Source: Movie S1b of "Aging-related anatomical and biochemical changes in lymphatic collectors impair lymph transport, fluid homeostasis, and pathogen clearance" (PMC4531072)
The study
The authors compare lymphatic collectors, the vessels that carry lymph towards the lymph nodes, in adult and aged rodents, looking at their structure, proteins and function.

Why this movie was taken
It is part of the intravital measurements of contractile activity. It shows a mesenteric lymphatic collector in an anaesthetised 24-month-old male Fischer 344 rat; the companion movie shows a 9-month-old. A loop of intestine was drawn out and the mesentery bathed in warm (38 °C) albumin-salt solution, with no drug tested. The image is greyscale, from a high-speed camera on an intravital microscope, with no fluorescent marker described. Bottom: the tissue, with unlabelled axes that are probably pixels. Top left: diameter (µm) against time, from software that tracks the vessel walls. Top right: velocity (mm/s) against time, presumably of lymph flow. Both plots fill in as the movie runs and their axes rescale. The time axis runs from 0 to about 30 s. There is no scale bar, and no label marks the vessel or the age.

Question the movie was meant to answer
How does a collector of this age behave over time in diameter and flow, and how does it compare with a younger adult's?

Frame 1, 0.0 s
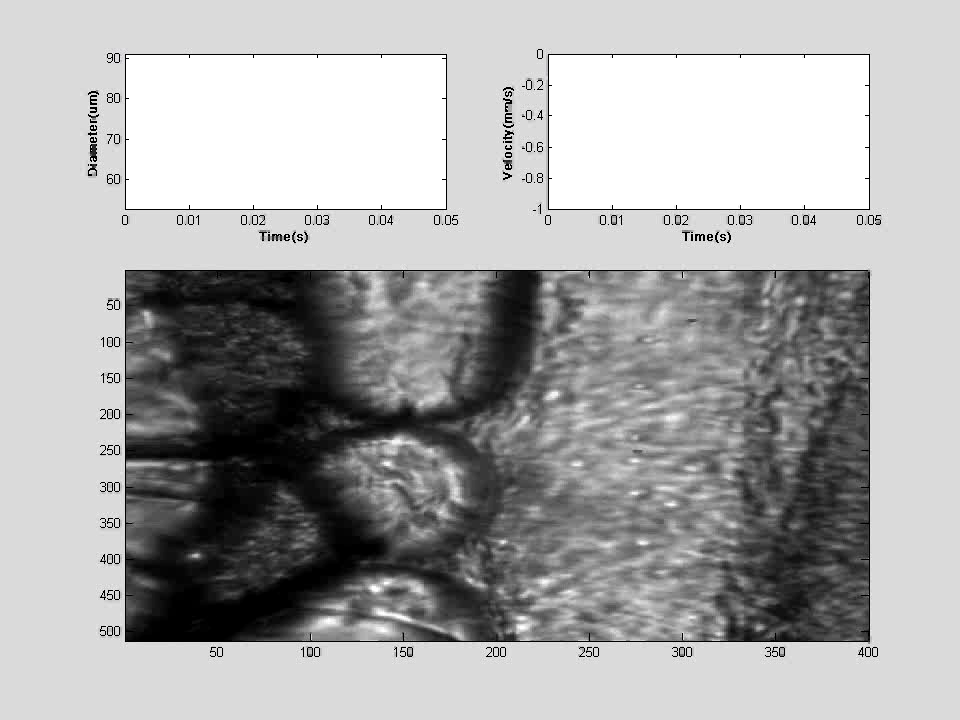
A mesenteric lymphatic collector works as both pipe and pump: endothelium lines it, one-way valves divide it into segments (lymphangions), and muscle cells in its wall contract on their own. From other work, pacemaking depolarisation opens calcium channels and the muscle shortens together; the squeeze raises pressure, closes the upstream valve and pushes lymph downstream. The segment then relaxes and refills. Stretch strengthens the beat, while nitric oxide from sheared endothelium relaxes the wall.

Here the collector is probably the broad pale band running beside the large, dark-rimmed rounded cells, which are most likely mesenteric adipocytes; its far wall would be the darker, textured strip opposite them. Small bright specks in the band may be immune cells carried in lymph, the natural tracers for velocity, but one frame cannot show whether they move. No valve is clearly visible.

With no drug in the bath, the recording tests the aged muscle's own rhythm: how often, how deeply and how regularly it contracts, and whether each beat moves lymph. The lumen looks open, yet both traces are empty, so the phase of the cycle is unknown. Ageing could weaken the pump through thinner muscle, altered matrix or disturbed nitric oxide signalling; this frame favours none of these.

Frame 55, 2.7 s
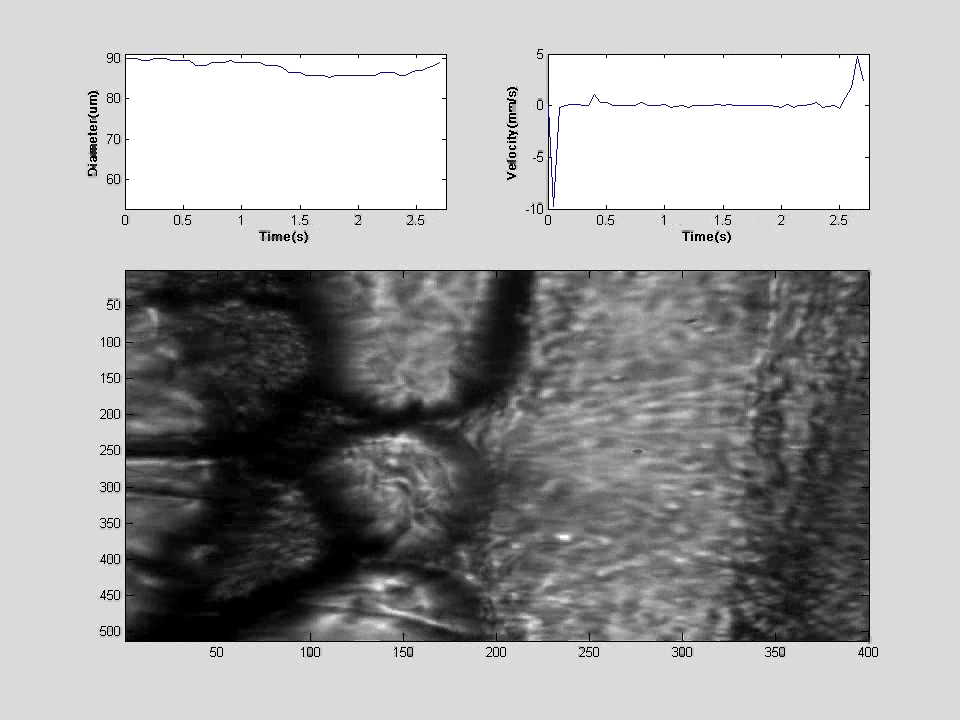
The collector spends most of this interval in a quiet, filled state, then lymph moves without the tracked segment squeezing. For about 2 s velocity stays near zero and bright specks in the lumen hold their places. Diameter eases from about 90 to 86 µm, but the adipocyte border and far wall keep their spacing, so this is probably tracking drift rather than tone. The isolated −10 mm/s reading at the start has no matching diameter change and is probably a tracking artefact.

From about 2.05 s the specks start together along the vessel, away from the upper adipocyte and toward the lower one, and speed up to at least 0.15 mm/s by 2.4 s, after which they move too fast to follow; the trace then climbs to nearly 5 mm/s. The tissue beside them stays put, so they are carried in lymph. Meanwhile the segment re-widens by 3 to 4 µm to about 89 µm, and the adipocytes are pushed aside. Widening with inflow suggests filling by the contraction of a neighbour on the upper-adipocyte side, though gut or breathing movement could contribute. If so, stretch may trigger this muscle next.

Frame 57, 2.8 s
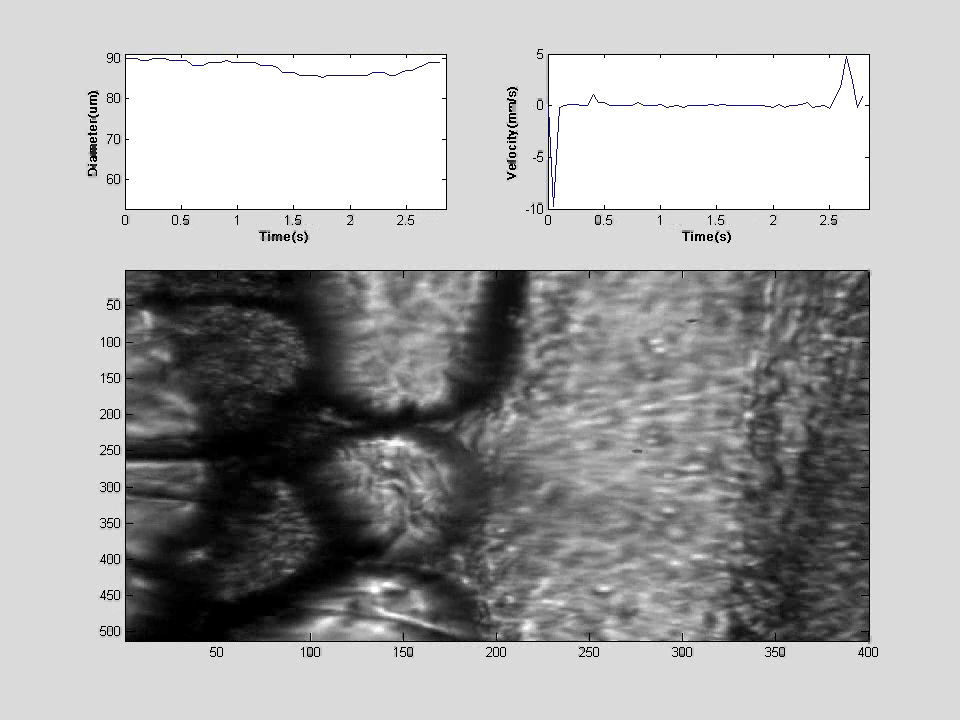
The collector has nearly stopped filling but has not started a beat: diameter levels off at about 89 µm as the inflow pulse fades. Velocity falls from about 2.4 mm/s to roughly zero, then recovers to only about 1 mm/s. If the trace is reliable, the pulse carried lymph roughly half a millimetre in about a quarter of a second, which would suit a brief push from a neighbouring lymphangion. Some lymph is probably still moving, because the bright speck beside the lower adipocyte has gone and a new pair has appeared near the upper one. They are now too fast to follow, but this fits the direction set when the pulse began, from the upper adipocyte toward the lower; the dip to zero could be a tracking miss.

The adipocytes still shift slightly away from the lumen while the far wall moves the other way, so the last of the stretch is real widening and not the mesentery sliding. Fine streaks across the vessel may be circumferential muscle cells, though the stretched display exaggerates them. Any stretch-triggered contraction has yet to show.

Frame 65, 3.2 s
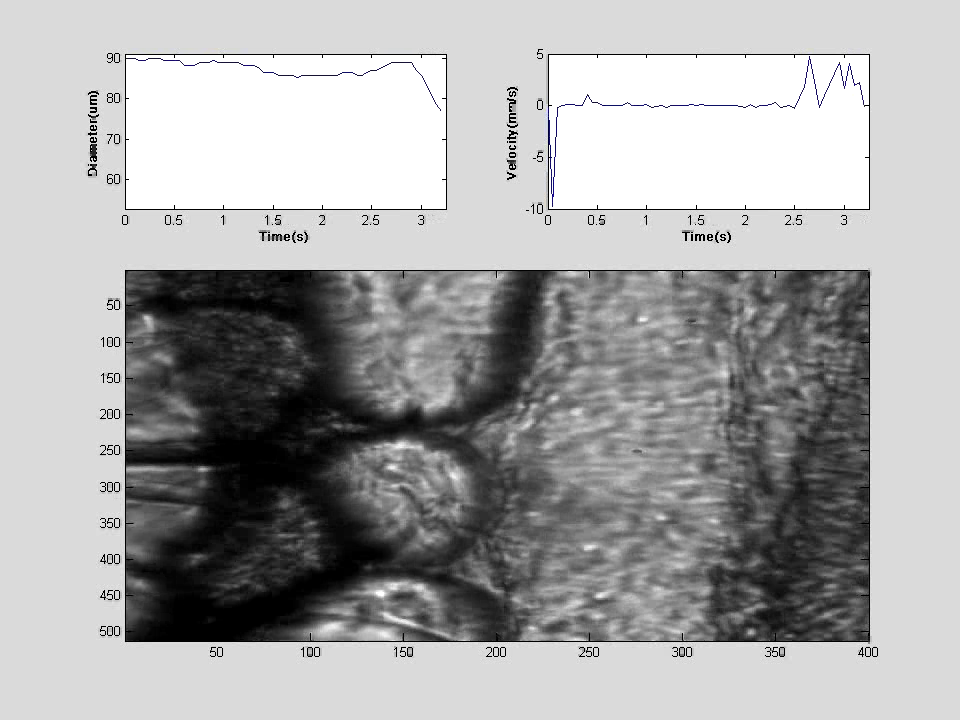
The collector now begins its own beat: wall muscle shortens and starts emptying the segment. Diameter holds at about 89 µm until 2.9 s, then falls to 77 µm by 3.2 s, far faster than the earlier drift, and is still falling. The adipocytes are drawn toward the lumen as the far wall moves in to meet them, so whole-tissue movement alone cannot explain it. Probably calcium entry after an action potential drives this shortening; if the vessel stays round, it has already displaced about a quarter of the segment's volume.

Velocity rises to about 4 mm/s in jagged peaks, with the same sign as the first pulse, and specks change place too fast to follow. The final drop to zero during narrowing may be a tracking miss, or inflow and outflow briefly balancing.

Lymph began to move about 0.8 s before this squeeze, and the segment to widen about 0.7 s before it. That fits stretch triggering the beat, but equally a contraction wave conducted muscle to muscle from a neighbouring lymphangion; such waves do run along rat mesenteric vessels (PMC12148206).

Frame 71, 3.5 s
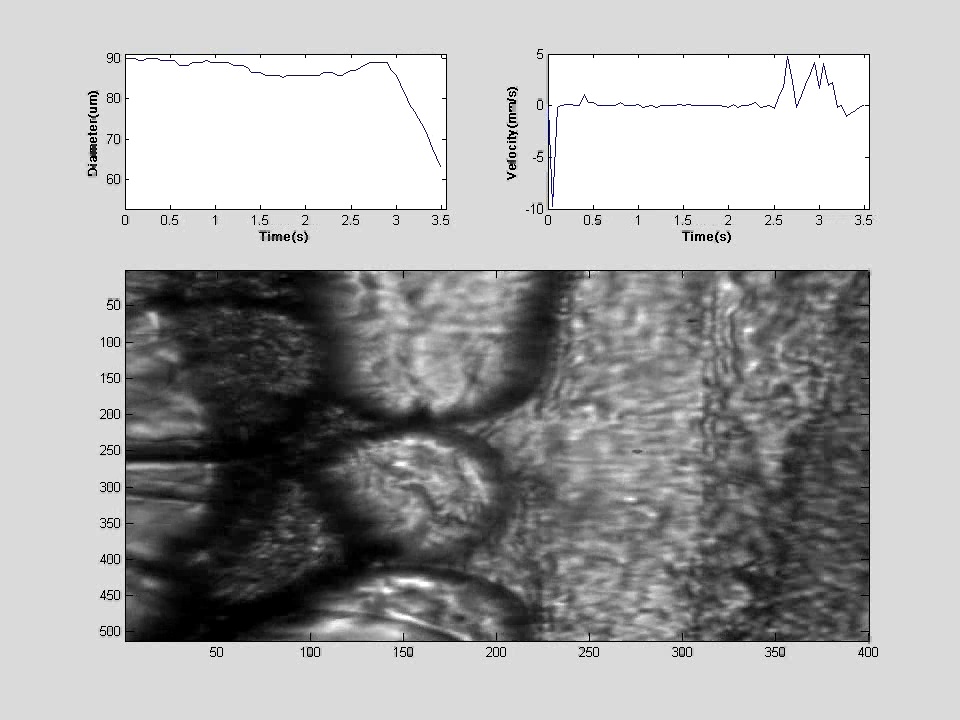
The collector's muscle is in mid-systole and still shortening, driving a deep contraction despite the animal's age. Diameter falls almost steadily from 77 to 63 µm, a total loss of nearly 30%, while both walls converge and drag the adipocytes with them. If the vessel stays round, about half the segment's starting volume has now gone, and relaxation has not begun. Lines running along the far wall and beside the upper adipocyte grow clearer, probably the wall thickening or its lining folding as circumference shrinks, though a focus shift could contribute.

Lymph keeps leaving, with a brief hesitation. The velocity trace slips to about −1 mm/s near 3.3 s and returns to zero, and a group of specks in mid-vessel does seem to slow from 3.30 to 3.35 s. But specks then travel on from the upper toward the lower adipocyte, at roughly 0.4 mm/s by 3.45 to 3.5 s, the direction of the first inflow. So the zero reading does not mean ejection has stopped; the tracker probably loses the few specks against a wall that is itself moving. Nothing here shows backflow or lymph leaving toward both ends.

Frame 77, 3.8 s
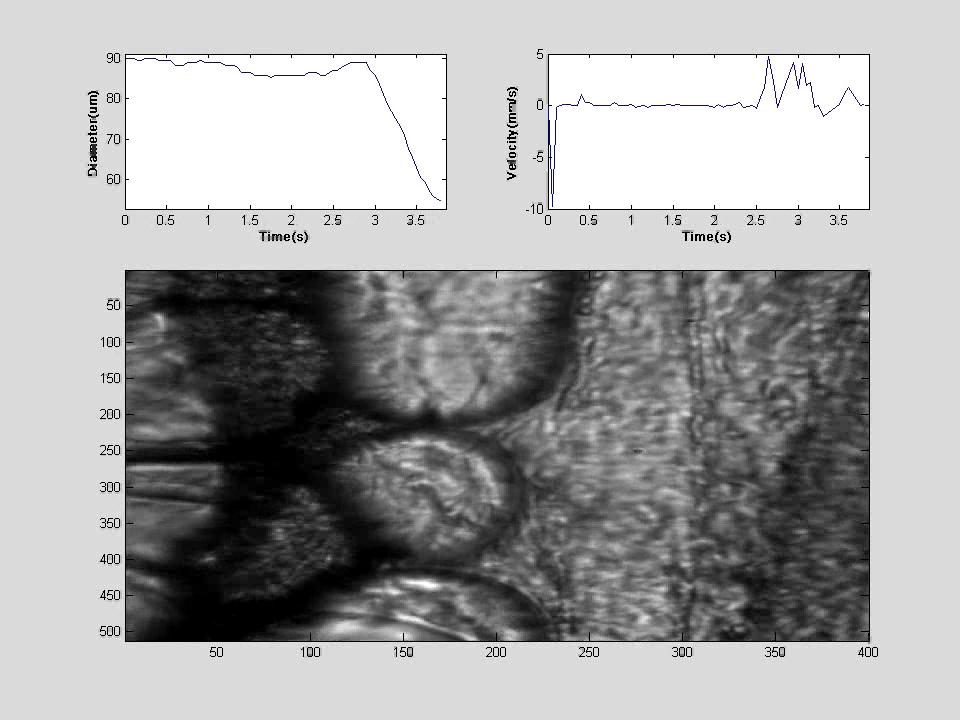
The collector is nearing the end of its squeeze: the muscle is still shortening, but ever more slowly. Diameter falls from 63 to about 55 µm, and its decline drops from nearly 50 µm/s at mid-beat to perhaps 10 to 15 µm/s, as the walls and adipocytes make their last small moves inward. The muscle is probably approaching a balance between its weakening force at short length and the load of lymph pressure and compressed wall; falling calcium could add to this. Relaxation has not begun.

The beat has narrowed the vessel by nearly 40% in about 0.9 s, displacing roughly 60% of the segment's volume if it stays round. So this aged muscle can still contract strongly, though one beat says nothing about rate or regularity.

Lymph is still being ejected. The trace gives a second, weaker pulse, peaking near 1.7 mm/s at 3.6 s before returning to zero, and specks change place around it in the same direction as before, toward the lower adipocyte. Late ejection explains this most simply, though a neighbouring segment could add to it. By 3.8 s too few specks are distinct to say whether flow has stopped.

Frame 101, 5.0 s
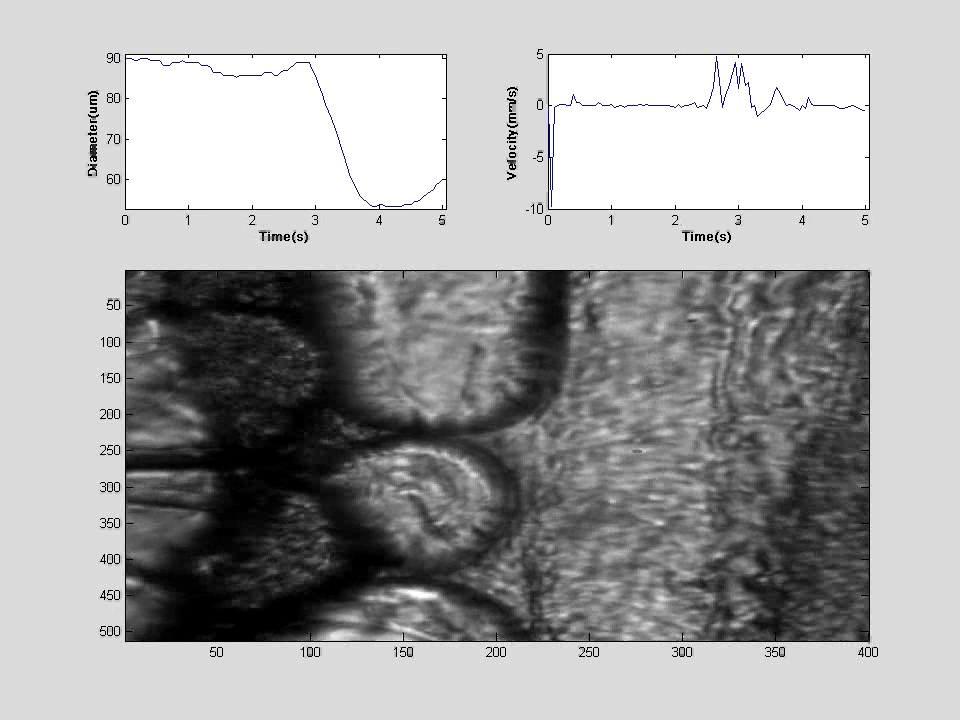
The collector finishes its squeeze, holds it briefly, then relaxes and refills from the upper-adipocyte side. Diameter bottoms out near 53 µm at about 3.9 s, stays there for roughly half a second, then climbs to 60 µm by 5.0 s as the far wall moves outward and the adipocytes ease back. The completed beat narrowed the vessel by 40%, an ejection of about 64% if it stays round.

Reopening is so far several times slower than the squeeze. Probably the muscle is clearing calcium and its cross-bridges are detaching gradually, while elastic recoil, tissue tethering and incoming lymph widen the vessel. The adipocytes and far wall have separated rather more than the trace shows, so the true diameter at 5.0 s may be about 65 µm.

Lymph is moving fast although the velocity trace stays near zero. From about 4.6 s specks enter beside the upper adipocyte and run toward the lower one at about 0.5 mm/s, the direction of the earlier pulses. The trace's −0.4 mm/s at the end is therefore not filling from the other end. The relaxing wall probably draws lymph in and through, since this flow is more than the visible stretch needs to fill.

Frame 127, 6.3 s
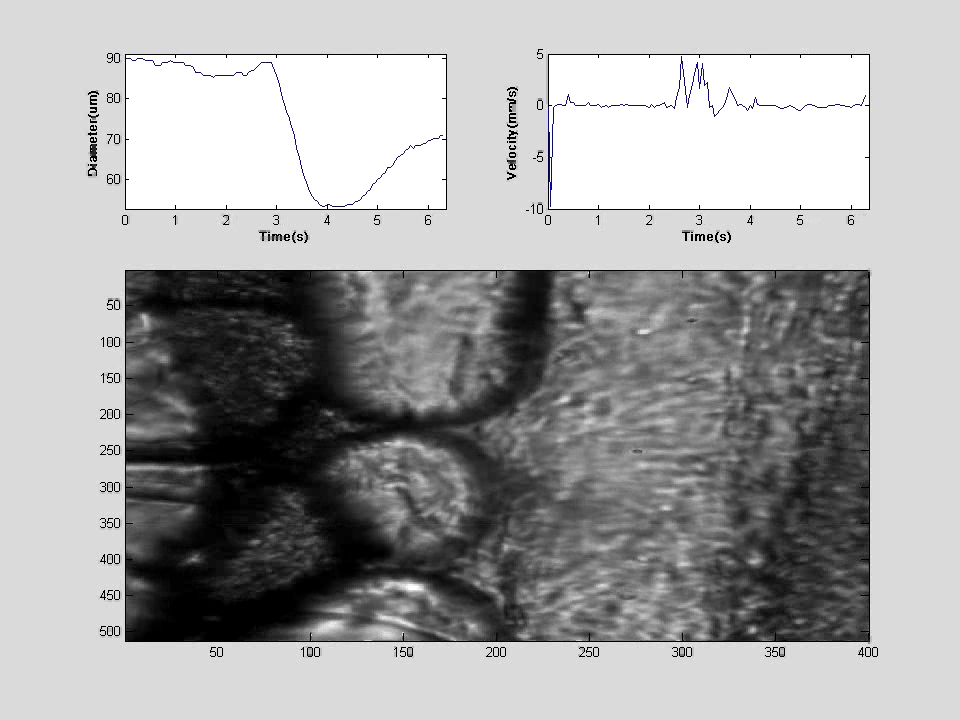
The collector is still in diastole, and its refilling is slowing as the inflow dies away. The trace rises from 60 to about 68 µm by 5.7 s, then only to about 71 µm by 6.3 s. The spacing of adipocytes and far wall suggests the trace now reads low, with the vessel nearer 75 to 77 µm. On that estimate nearly two thirds of the lost diameter is back, or a little under 60% of the ejected volume if the vessel stays round.

The inflow follows the same course. Specks run from the upper toward the lower adipocyte at about 0.4 to 0.5 mm/s near 5.3 s, and at less than 0.1 mm/s by 6.2 s, so lymph is still arriving from the same side as before the beat. The muscle has probably finished most of its active relaxation, and the suction of the reopening wall is fading; residual tone or a stiffer aged wall would also slow the last part.

The velocity trace misses this inflow, staying near zero with a dip to about −0.5 mm/s. Its rise to about 1 mm/s at the very end has no counterpart in the specks, which go on decelerating, and no second squeeze has begun.

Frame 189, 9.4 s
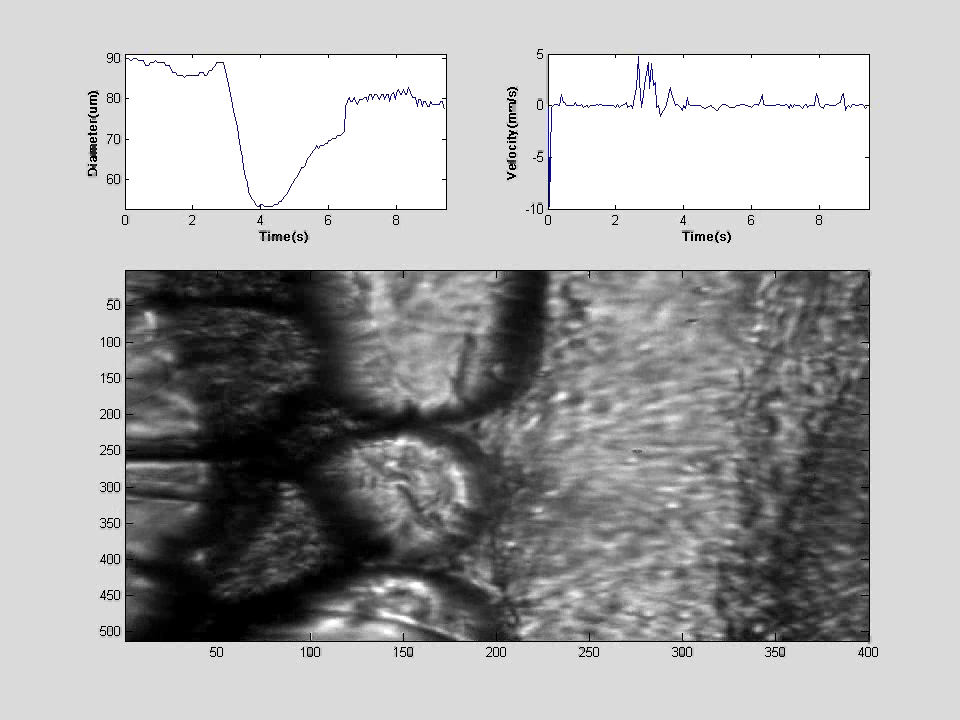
The collector remains in diastole without a second squeeze, its inflow fading almost to nothing before a fresh pulse of lymph begins at the end. Diameter steps from about 72 to 79 µm near 6.5 s almost at once. Neither the adipocytes nor the far wall makes a matching jump; they continue to separate smoothly, so the tracker has probably caught up with walls it had been under-reading. The trace then hovers around 78 to 82 µm, still below the 89 µm before the beat. Both walls shake together about six times a second, probably with the arterial pulse, which leaves their spacing almost unchanged; the 1 to 2 µm ripple is therefore mostly edge-finding noise.

Specks drift from the upper toward the lower adipocyte ever more slowly, from about 0.07 mm/s to 0.01 mm/s by 9 s. Velocity blips of about 1 mm/s near 6.3, 7.9 and 8.7 s do not disturb this drift and are probably tracking errors. From about 9.15 s the specks abruptly speed up to nearly 0.2 mm/s in the same direction, which the trace misses, and the walls begin to part. Stretch is rising again, but the muscle has not yet answered, more than 6 s after the first beat began.

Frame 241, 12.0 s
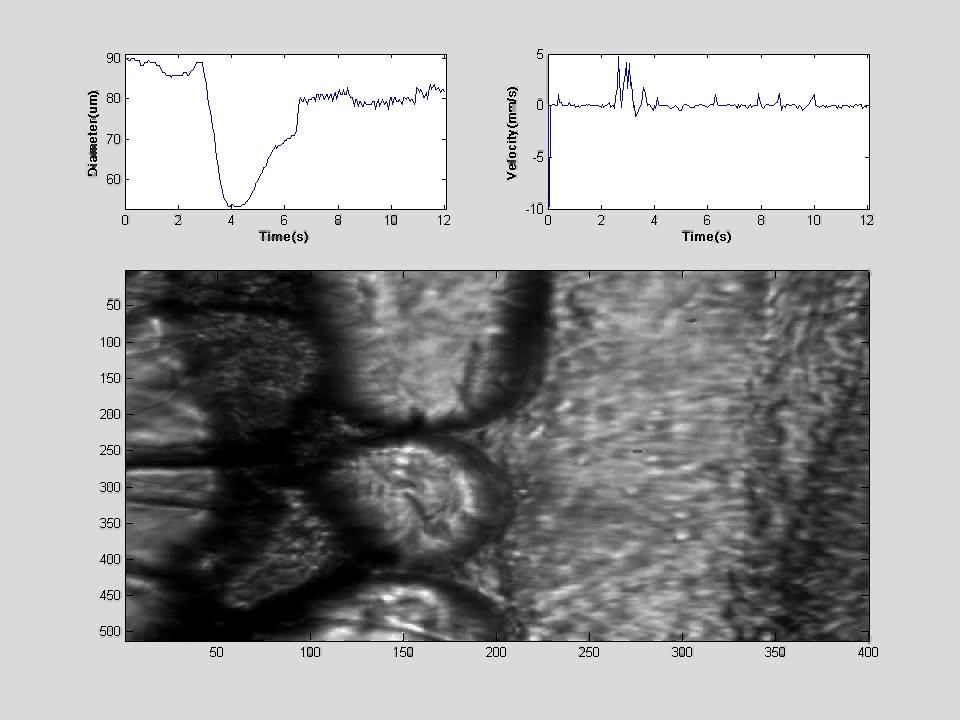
The collector receives a pulse of lymph and is stretched by it, yet its muscle stays in diastole, 9 s after the first beat began. Specks run from the upper toward the lower adipocyte at up to about 0.2 mm/s, slow after 9.9 s and stop near 11.2 s. Between about 9.2 and 9.9 s the adipocytes and far wall move apart by roughly 3 µm, so the pulse really fills the segment. The diameter trace misses this, holding at 78 to 80 µm until about 10.9 s before moving up to 81 to 83 µm; it also misses the flow, showing only a brief rise to about 1 mm/s near 10.0 s. The pulse may come from a weak contraction upstream, or from gut movement.

From 11.2 s the specks creep backward at about 0.02 mm/s while the whole mesentery slides, so the sloshing is probably passive.

This stretch was as large as the one that preceded the first beat but only brought the segment to about 84 µm, short of 89 µm. The muscle may need a fuller segment, or a conducted signal that did not come. Slow intrinsic pacemaking, or restraint by nitric oxide or histamine, would look alike.

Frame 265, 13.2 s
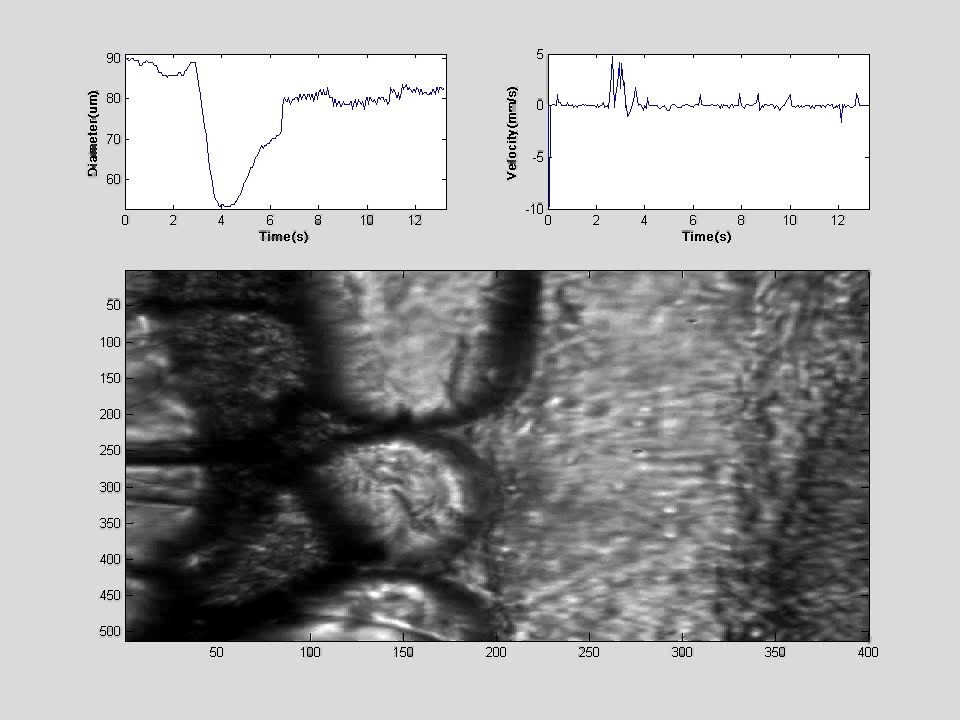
The collector stays in diastole: more than 10 s after its only squeeze began, the muscle has not fired a second one. Diameter stays near 81 to 83 µm, so the segment is neither filling appreciably nor contracting. The adipocytes and far wall shift sideways together, and slightly along the vessel, which is the mesentery moving as a whole rather than the wall shortening.

Lymph creeps backward, toward the upper adipocyte, at about 0.02 mm/s until about 12.6 s, then turns and begins to creep forward again. Over the whole swing it retreats only some 15 to 35 µm, too little to empty the segment; with the mesentery sliding at the same time, passive sloshing is the likeliest cause. In other work lymphatic valves rest open and pass some backflow (PMC6650476), so this does not show a faulty valve. Velocity dips to about −1.7 mm/s near 12.1 s and rises to just over 1 mm/s near 12.8 s, each for about 0.1 s; the specks show neither, so both are probably tracking errors.

With lymph almost stationary, the muscle probably gains little new stretch to advance its pacemaker. Low shear would also be expected to reduce flow-driven nitric oxide, which in aged mesenteric collectors is largely lost anyway (PMC5454878), making that form of restraint a weaker explanation for the pause.

